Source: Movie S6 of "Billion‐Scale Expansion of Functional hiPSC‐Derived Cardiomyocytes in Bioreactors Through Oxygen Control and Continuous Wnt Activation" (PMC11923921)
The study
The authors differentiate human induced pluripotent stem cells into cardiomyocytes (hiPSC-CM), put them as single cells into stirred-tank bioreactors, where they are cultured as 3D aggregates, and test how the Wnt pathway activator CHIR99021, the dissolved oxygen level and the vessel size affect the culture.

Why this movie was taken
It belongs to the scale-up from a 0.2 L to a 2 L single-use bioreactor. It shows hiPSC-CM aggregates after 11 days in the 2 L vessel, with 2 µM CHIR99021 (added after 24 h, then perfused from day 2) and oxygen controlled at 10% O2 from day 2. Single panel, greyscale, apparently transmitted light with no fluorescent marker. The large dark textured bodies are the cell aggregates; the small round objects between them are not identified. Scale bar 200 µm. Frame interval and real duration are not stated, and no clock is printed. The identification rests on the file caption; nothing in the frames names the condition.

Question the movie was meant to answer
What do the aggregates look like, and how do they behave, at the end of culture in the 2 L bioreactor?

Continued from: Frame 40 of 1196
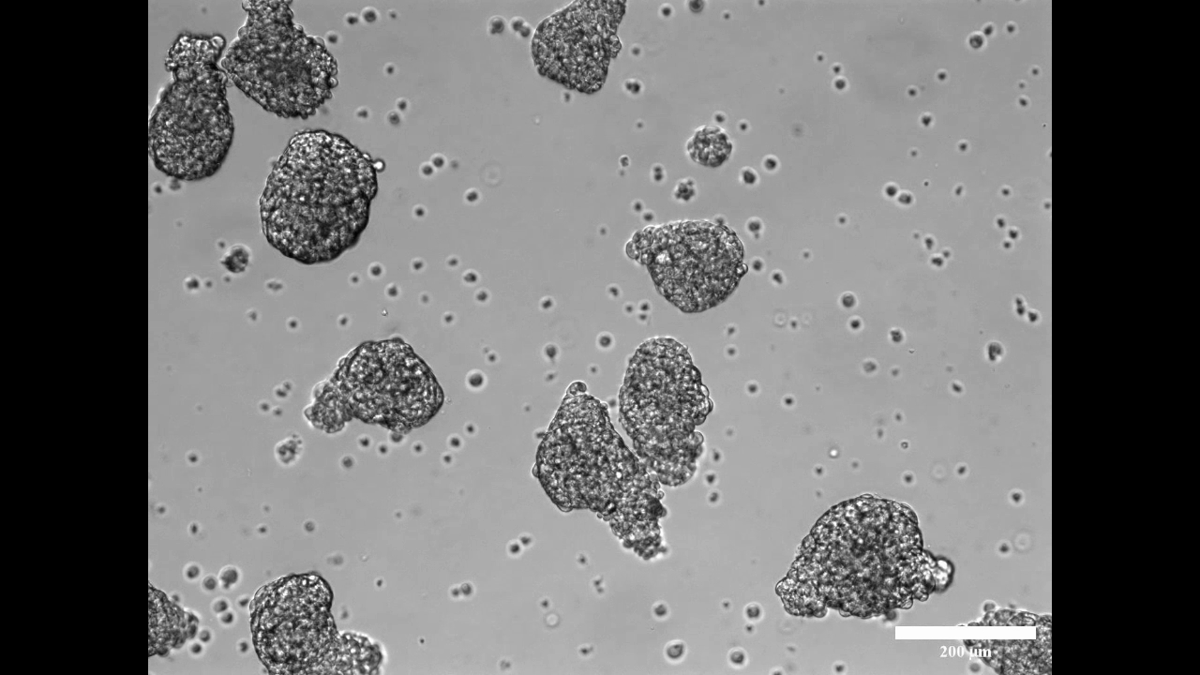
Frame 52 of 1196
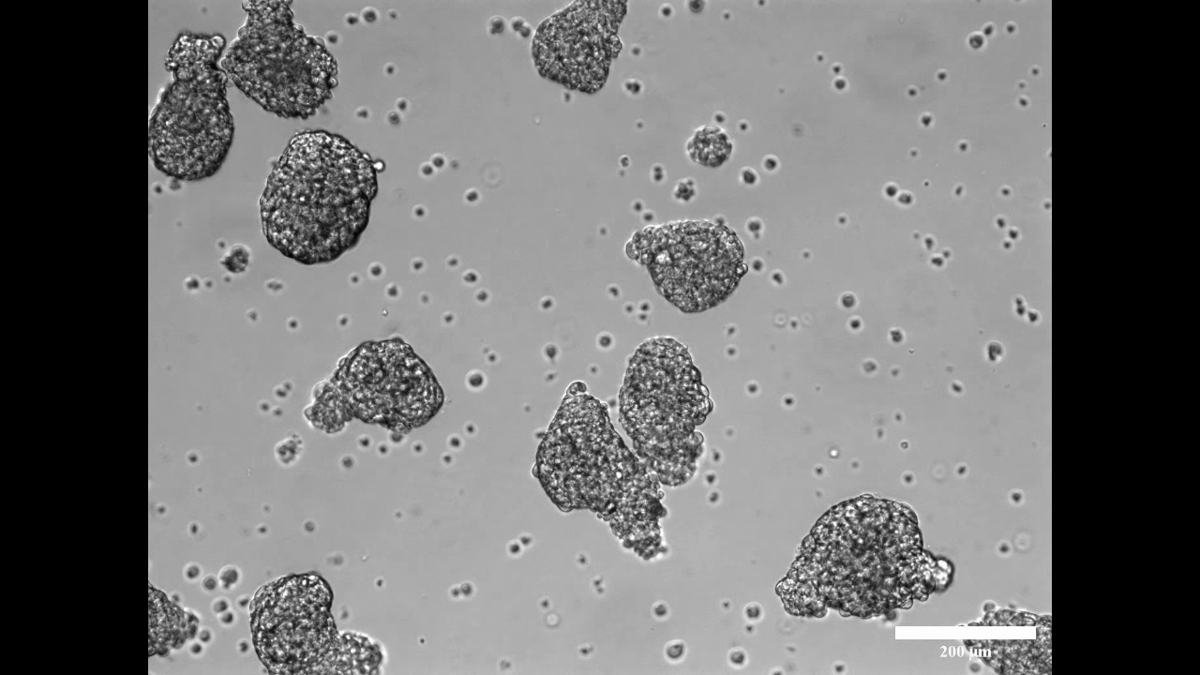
One aggregate relaxes while another starts to contract. The rounded aggregate has eased from about 1.55 to 1.2 µm of displacement by frame 52, and its fold is still visible, so its relaxation is slower than its rise. Sarcomeres re-lengthen as calcium is cleared, and elastic recoil of the tissue helps restore the resting shape.

The bowl-shaped aggregate cut off by the field edge begins to move at about frame 45 and has shifted about 1 µm by frame 52. Its onset comes some 35 frames after that of the rounded aggregate, so the two are not following a common signal or a stage shift, which fits separate pacemakers in tissues without shared gap junctions. The aggregate with the knobbly lobe and the touching pair keep their borders and cleft, and the free cells hold their spacing.

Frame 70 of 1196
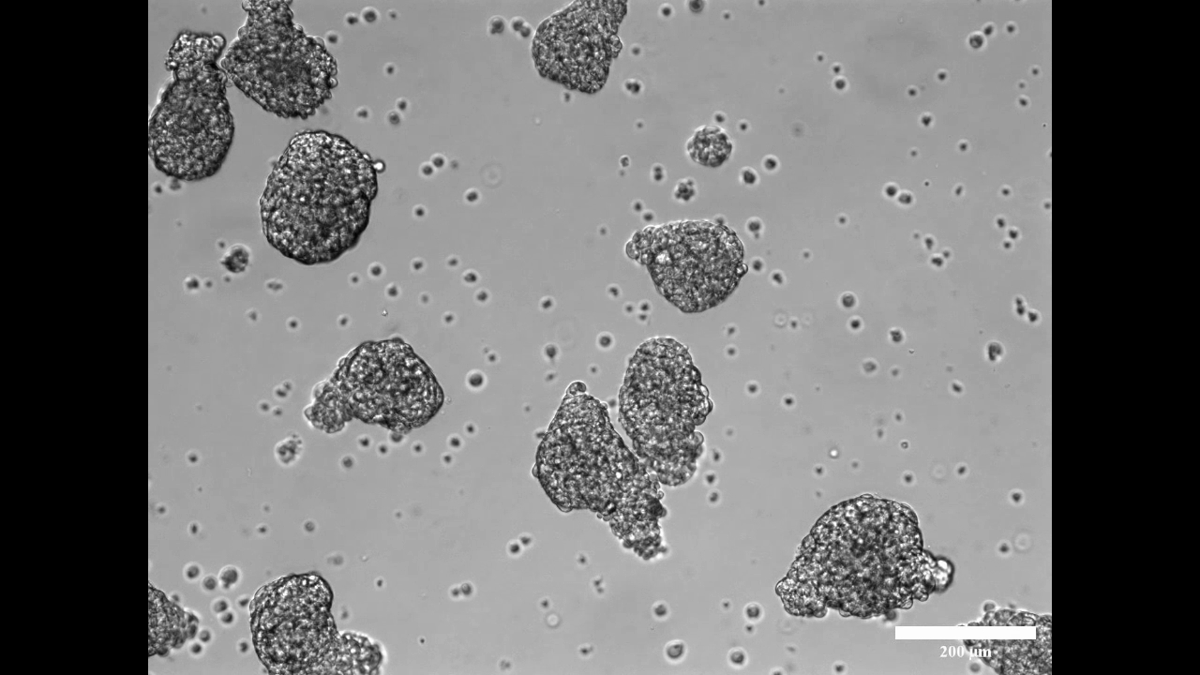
Several aggregates are now at different phases of a beat. The rounded aggregate is about half relaxed, down to roughly 0.8 µm of displacement by frame 70. The bowl-shaped aggregate at the field edge reaches its peak of about 1.3 µm at frames 61-69. The pear-shaped aggregate with a knobbly cap starts to contract at about frame 53, and its cap has moved more than 1.5 µm by frame 70. The oval partner of the touching pair begins to move at about frame 67.

Staggered onsets across tissues that do not share gap junctions point to an independent pacemaker in each. The aggregate with the knobbly lobe is still at rest, and the free cells keep their spacing, so neither flow nor a shift of the whole field explains the movements. The quick rise and slower return, now visible in the rounded aggregate, match calcium-driven shortening followed by slower calcium removal.

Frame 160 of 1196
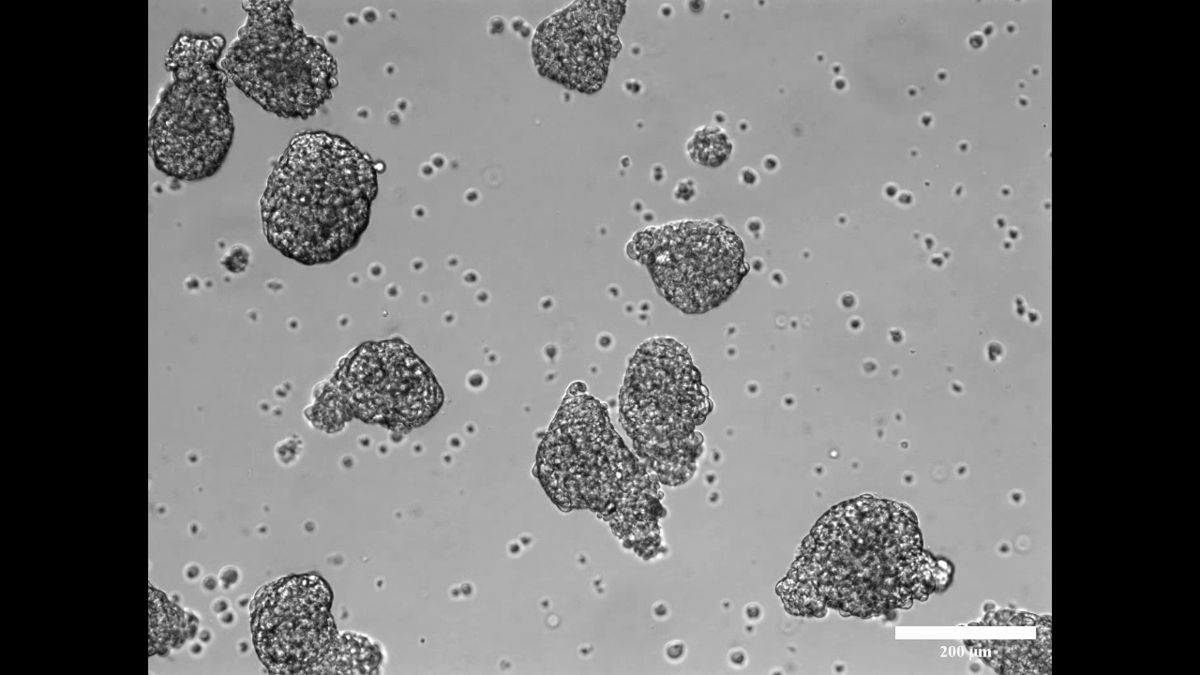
The oval partner of the touching pair completes a beat. It shortens quickly, its ends drawing together by about 3 µm (about 1.6%) at frame 89, and it is almost back by frame 113. The tailed partner moves bodily by about 1 µm in step with it but hardly deforms, so it is probably pushed by the contracting tissue and is not itself shortening. The cleft widens by about 1 µm meanwhile. The pear-shaped and bowl-shaped aggregates finish relaxing by about frames 105-120, and the rounded aggregate creeps back to rest.

The aggregate with a bright patch at the base of its side lobe then contracts from about frame 142. Its tissue moves 1.5 µm within about five frames and 2.2 µm by frame 160, faster than the rounded aggregate did. Free cells away from the tissues move less than 0.1 µm, so these are local, calcium-driven contractions, each probably set by its own pacemaker.

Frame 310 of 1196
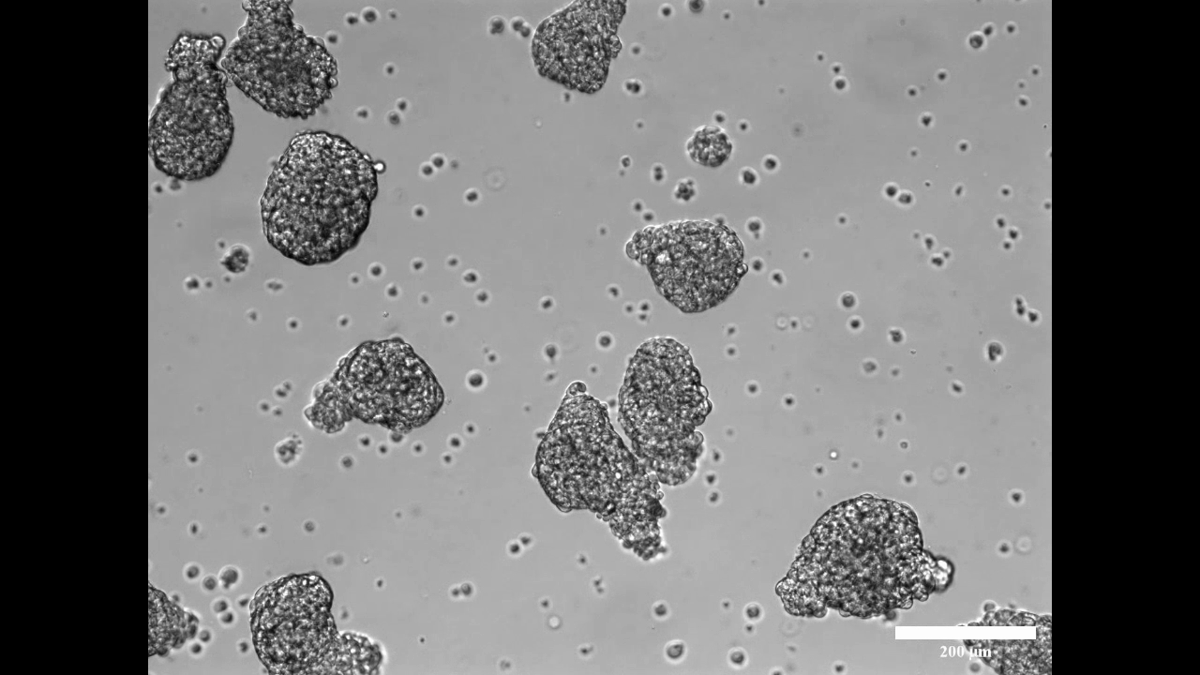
The aggregate with the bright patch completes its beat. It peaks near frame 167, with its tissue moved about 2.2 µm and parts of its edge about 3 µm, is half relaxed by frame 185 and nearly at rest by about frame 205. A fast rise with a slower return is typical of calcium release followed by reuptake.

Other tissues follow on their own schedules. The round cluster about 60 µm across twitches briefly between frames 167 and 195, with less than 1 µm of movement. The aggregate with the knobbly lobe, quiet until now, contracts from about frame 205, peaks at 229 and relaxes by about 280. The oval partner of the touching pair fires again at about frame 301, roughly 235 frames after its first beat, and the bowl-shaped aggregate restarts near frame 305. Recurrence in the same tissue with the same pattern makes beating a much better explanation than rocking. The rounded aggregate stays at rest.

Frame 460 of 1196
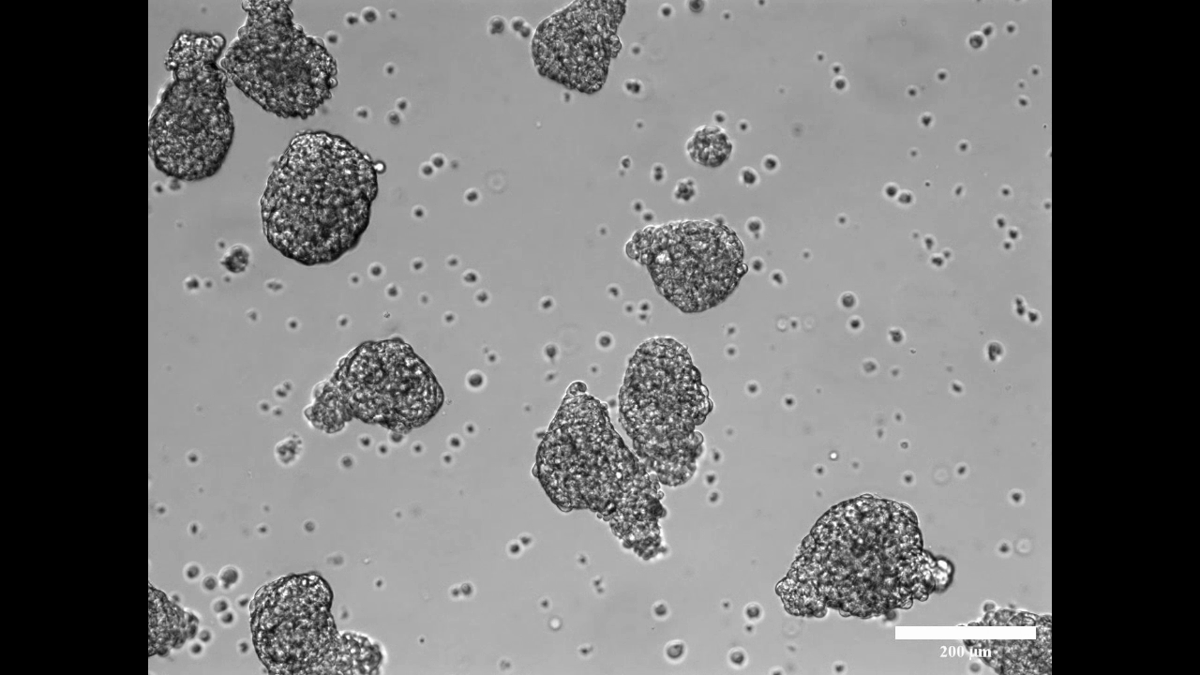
The cardiomyocytes are beating in several aggregates, each at its own time. The oval partner peaks at frame 323 and relaxes by about 350, repeating its first beat almost exactly and shifting its tailed partner about 1 µm again. The bowl-shaped aggregate peaks at 325, and the one partly hidden by the scale bar at about 343. The domed aggregate with a side bulge at the field edge contracts more slowly, peaking near 385 with up to 2 µm of movement. The small round cluster twitches again at 407-435, and the pear-shaped aggregate starts a second beat at about 449, some 400 frames after its first.

The rounded aggregate and the one with the bright patch rest throughout. Contraction under continuous CHIR99021 is plausible: in other hiPSC-CM cultures it repressed sarcomere build-up but treated cells remained contractile (PMC11784517). The free cells do not move with the beats, which rules out pulsing flow.

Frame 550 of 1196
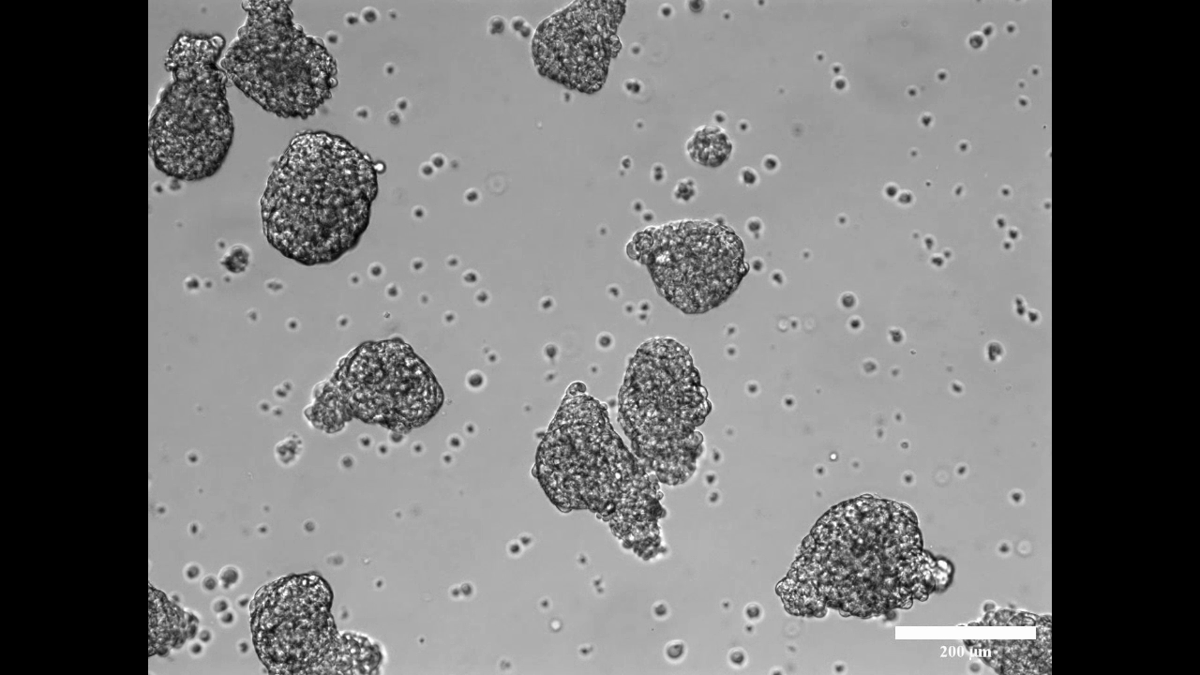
The aggregate with the bright patch beats a second time. It is at rest to about frame 520, then contracts within about ten frames and peaks near 541, with its tissue moved in the same direction and by the same amount as in its first beat about 380 frames earlier. A repeated, identical excursion fits a pacemaker that fires rarely but drives the whole coupled tissue each time. By frame 550 relaxation has just begun.

The oval partner of the touching pair also contracts, starting at about frame 531 and close to its peak at 550. The cleft widens by about 1 µm as the tailed partner is again displaced without deforming much. The pear-shaped aggregate peaked at about 471 and relaxed by about 500. The rounded aggregate, the knobbly-lobed one and the dome-shaped one stay at rest, so beating is not synchronised across the field.

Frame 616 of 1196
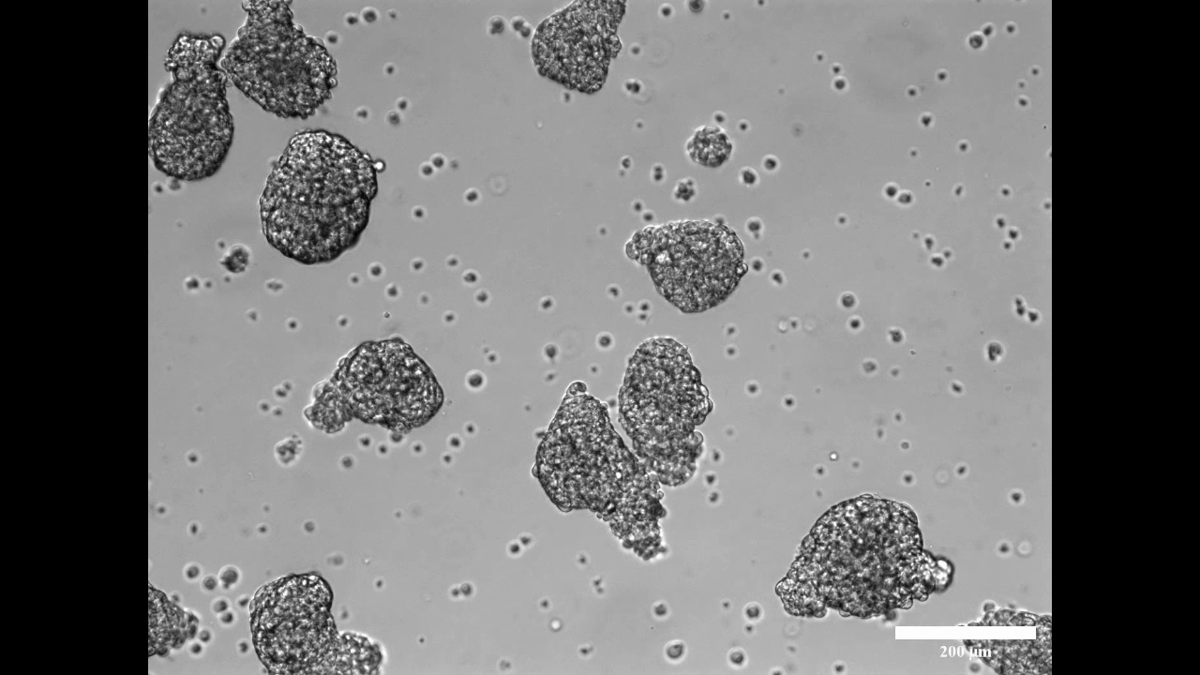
The rounded aggregate starts a second contraction. It is at rest until about frame 597, then its tissue moves steadily, about 1.4 µm by frame 616, while its attached cell or bleb is carried about 2 µm and the transverse fold deepens again. Direction and pattern match its first beat nearly 590 frames earlier, as expected if the same pacemaker region drives the same coupled tissue. The fold probably marks a fixed boundary between regions that shorten unequally.

The oval partner and the aggregate with the bright patch both relax by about frame 577, and the small round cluster twitches at 579-601. A brief displacement of about 0.4 µm at frames 567-577 affects all tissues and free cells alike, so it is a stage jog and not a contraction. Each tissue keeps its own rhythm, from about 590 frames in the rounded aggregate to about 230 in the oval partner.

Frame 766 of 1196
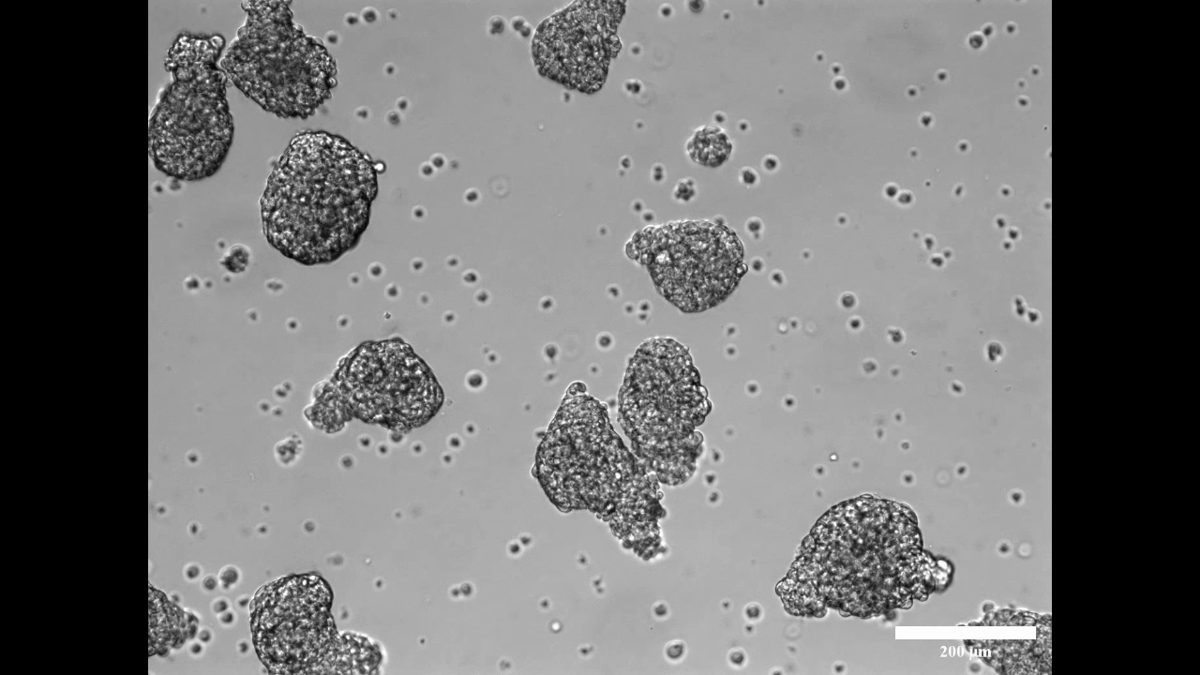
The rounded aggregate peaks at about frame 627, with its tissue moved about 1.7 µm, is roughly 40% relaxed by 651 and is nearly back by about 690-720, when its fold fades again. This repeats its first beat, including the slow return, so a single prolonged twitch explains the fold's persistence and no second resting posture is needed.

Other tissues beat in turn. The bowl-shaped aggregate contracts from about 625 and peaks at 647. The one with the knobbly lobe contracts from about 653, some 450 frames after its first beat, and relaxes by about 727. The aggregate partly hidden by the scale bar peaks near 761, and the oval partner is rising through its next contraction at 766. The bright-patch and dome-shaped aggregates rest. The free cells do not follow any of these events, and borders stay intact with no visible fusion or break-up.

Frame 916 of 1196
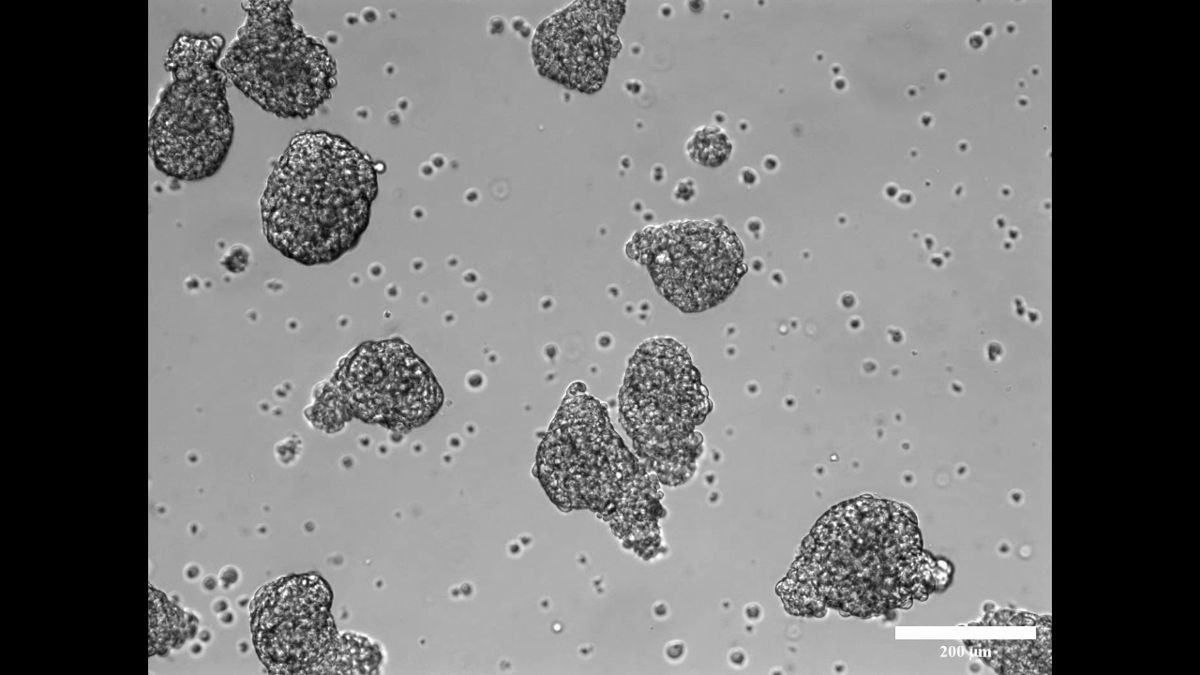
The oval partner of the touching pair completes its fourth beat, peaking at about frame 779 and relaxing by about 807. Its intervals have been close to 230 frames so far, so its pacemaker is steady. The tailed partner is displaced about 1 µm with little deformation and returns with it, and the cleft widens and narrows again.

The domed aggregate with a side bulge contracts from about 779, peaks near 819 and relaxes by about 860, the slowest rise in the field. The small round cluster twitches at 815-837, and the pear-shaped aggregate contracts from about 823, peaks at 849 and relaxes by about 880. The rounded aggregate, the one with the bright patch and the one with the knobbly lobe rest for most or all of the interval, and the dome-shaped one has not yet beaten. The touching partners have not visibly fused further, although fusion usually takes hours.

